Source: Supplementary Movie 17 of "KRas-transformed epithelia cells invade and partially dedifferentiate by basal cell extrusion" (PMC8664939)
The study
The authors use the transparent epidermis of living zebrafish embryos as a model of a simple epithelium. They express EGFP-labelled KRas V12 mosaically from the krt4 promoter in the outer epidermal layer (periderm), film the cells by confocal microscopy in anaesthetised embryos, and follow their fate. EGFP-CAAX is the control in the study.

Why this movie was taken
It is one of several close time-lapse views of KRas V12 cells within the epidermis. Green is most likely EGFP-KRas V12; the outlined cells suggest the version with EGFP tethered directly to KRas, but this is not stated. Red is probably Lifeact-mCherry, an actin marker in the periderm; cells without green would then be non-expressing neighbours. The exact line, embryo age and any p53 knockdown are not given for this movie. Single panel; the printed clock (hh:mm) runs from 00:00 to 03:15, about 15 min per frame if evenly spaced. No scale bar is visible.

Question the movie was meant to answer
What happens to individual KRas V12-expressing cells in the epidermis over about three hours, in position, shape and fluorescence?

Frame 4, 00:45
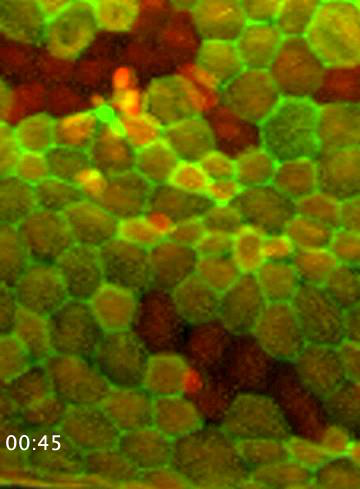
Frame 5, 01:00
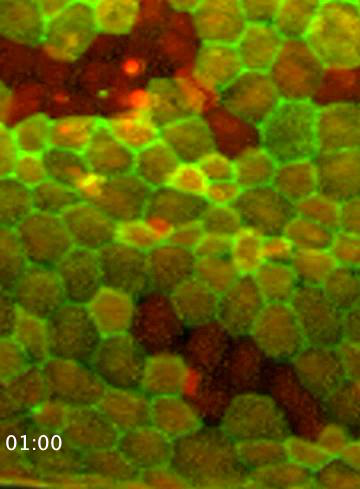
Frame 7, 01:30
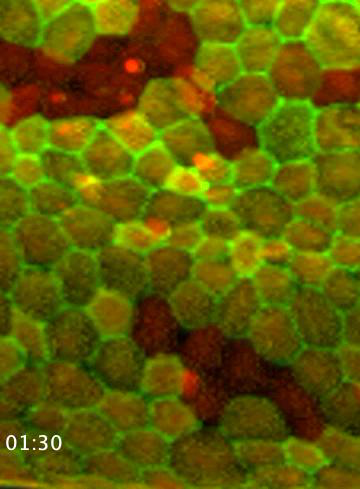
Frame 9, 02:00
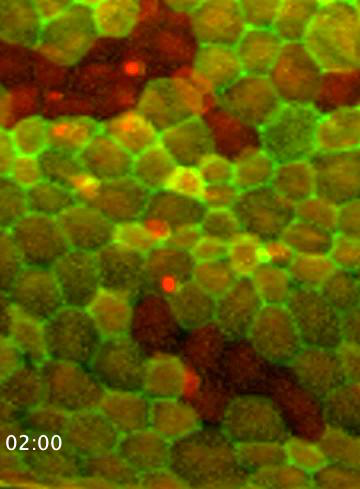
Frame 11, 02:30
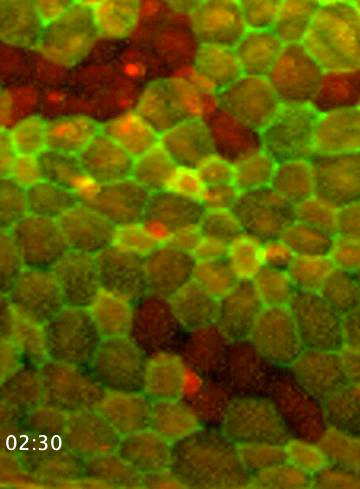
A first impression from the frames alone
A small Lifeact-rich body appears to travel, with turns, across the sealed sheet. Seen: one bright compact body appears in a new place in each of frames 6 to 10 while other fragments stay fixed, so whole-sheet drift does not explain it. Inference: if it is one object, it moves up to about four cell widths per 15 min and turns. The krt4-type marker should not label leukocytes, so an unlabelled phagocyte carrying keratinocyte debris fits. A motile remnant of a basally extruded cell is the main alternative. Identity between frames is not proved.

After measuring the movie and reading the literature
Fast red remnant moves after a cell breaks
In one movie, after a skin cell carrying a cancer gene breaks up, a small red piece appears two to four cell widths away every 15 minutes; the authors call it a migrating cell, but it could as well be a fragment carried by an unlabelled scavenger cell, and this movie cannot tell which.

What cannot be tested comes first. The movie has no leukocyte marker, no nuclear marker, no depth and a 15-minute interval, so what carries the red body, and whether it is alive, is unknown.

What is seen: at the edge of a patch of unlabelled neighbours, a rounded KRas V12 cell sits for half an hour and comes apart. At 00:45 it is several red bodies and a bright green piece. One red body settles nearby and stays to the end. Another turns up in a new place in each frame from 01:15 to 02:15, then is gone.

The first reader's observation holds for one body in one movie. After alignment, residual drift is about two pixels, while steps are 93-139 pixels, two to four cell widths, with sharp turns. A detector blind to the expected track finds exactly one large new red peak in 5 of 5 frames and in 0 of the next 3. Vacated sites return to background. One moving object is the simplest reading, although its red varies about twofold between frames.

The red label is periderm NTR-mCherry, not Lifeact. The event is not new: the movie's legend says the cell blebs, loses green and migrates away as a red cell, and the text ties this to shedding of the apical membrane. Reviewers asked whether such bodies were fragments inside immune cells; the authors replied that red cells would be seen arriving to engulf them. Where only periderm is red, an arriving leukocyte would be invisible (inference), so that reply does not settle this movie.

The pixels add a little. The traveller has about 20-45% of the parent's area and red, like its stationary sibling. Movie 18 gives a red remnant too, but it moves about one cell and stops: long travel in 1 of 2 movies. These facts lean towards debris carried by a phagocyte, a kind of event already published for Ras cells in zebrafish skin. Several measurements do not help it: blebs and green loss are equally expected of the authors' live cell, the stationary sibling is just as green-poor, and slight green at frames 9 and 10 does not suggest full quenching. No phagocyte is seen.

I put the phagocyte at about 43% and the live cell at about 33%; surface debris, epithelial pushing and mistaken identity share the rest. The same line with leukocyte and nuclear labels, filmed in depth every 30-60 seconds, would decide. The observation is real, but both it and its rival reading are already in the source paper and its review file, so interest is low.

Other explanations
1. Authors' reading, a live basally extruded cell that lost its green apex and migrates: about 33%. For: a green piece separates in f4, blebs are expected, slight green may remain, Movie 18 yields a similar red remnant, and DNA-labelled invaded cells are reported to survive (Movie 9; not opened). Against: the traveller is the minor part of an already rounded parent; Movie 18's remnant stops after about a cell. No nucleus is labelled, so survival is untested.
2. Loose debris on the outer surface or in the mounting gap: about 10%. For: no depth information; round green bodies appear and vanish in Movie 8. Against: agarose mounting; compact image at each site.
3. Dead fragment pushed by epithelial arms, known from blastula-stage zebrafish: about 7%. Against: much earlier stage, different tissue.
4. Different objects or local blebs at each site: about 6%. For: 15-min gaps, twofold change in red. Against: exactly one peak per frame in 5 of 5 frames, 0 of 3 afterwards, no residue.
5. Drift or display artefact: below 1%. All percentages are judgement.

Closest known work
Nearest: PMC8664939 (source; opened) describes this very event as a migrating live cell, and its review file holds the phagocyte alternative.
PMC3001901 (opened, passages): neutrophils and macrophages in zebrafish larval skin engulf V12RAS cells or fragments, and L-plastin+ cells contain mCherry+ debris. Same kind of event as the phagocyte reading; differs in labelled leukocytes and in melanocyte or goblet-cell clones.
PMC13522565 (opened, passages): epithelial arms push and disperse apoptotic targets in early zebrafish embryos; earlier stage.
PMC4221567 (search abstract only): HRas V12 in zebrafish epidermis, leukocyte infiltration.
PMC6224566 (search abstract only): vSrc cells split by a pseudo-cytokinetic ring.
What is left as new: only the measurements of this one movie (fragment size, stationary sibling, step lengths).

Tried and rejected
Whole-sheet drift: rejected. Permanent blebs flickering at each site: rejected. Lifeact identity: wrong, the line is NTR-mCherry. Green loss as a discriminator: rejected, since both main readings predict it and the stationary sibling is also green-poor. Movie 8 as a calibrated speed comparison: new-dot detection was noisy and skeletonising the dotted line broke it, so it stays rough. Movie 10 as a control for fast red bodies: its green cell and the macrophages in the crop hardly move. Movie 1: no red channel. Depth: not recoverable. Leukocyte speeds: searched but no paper read, so no numerical match is claimed.

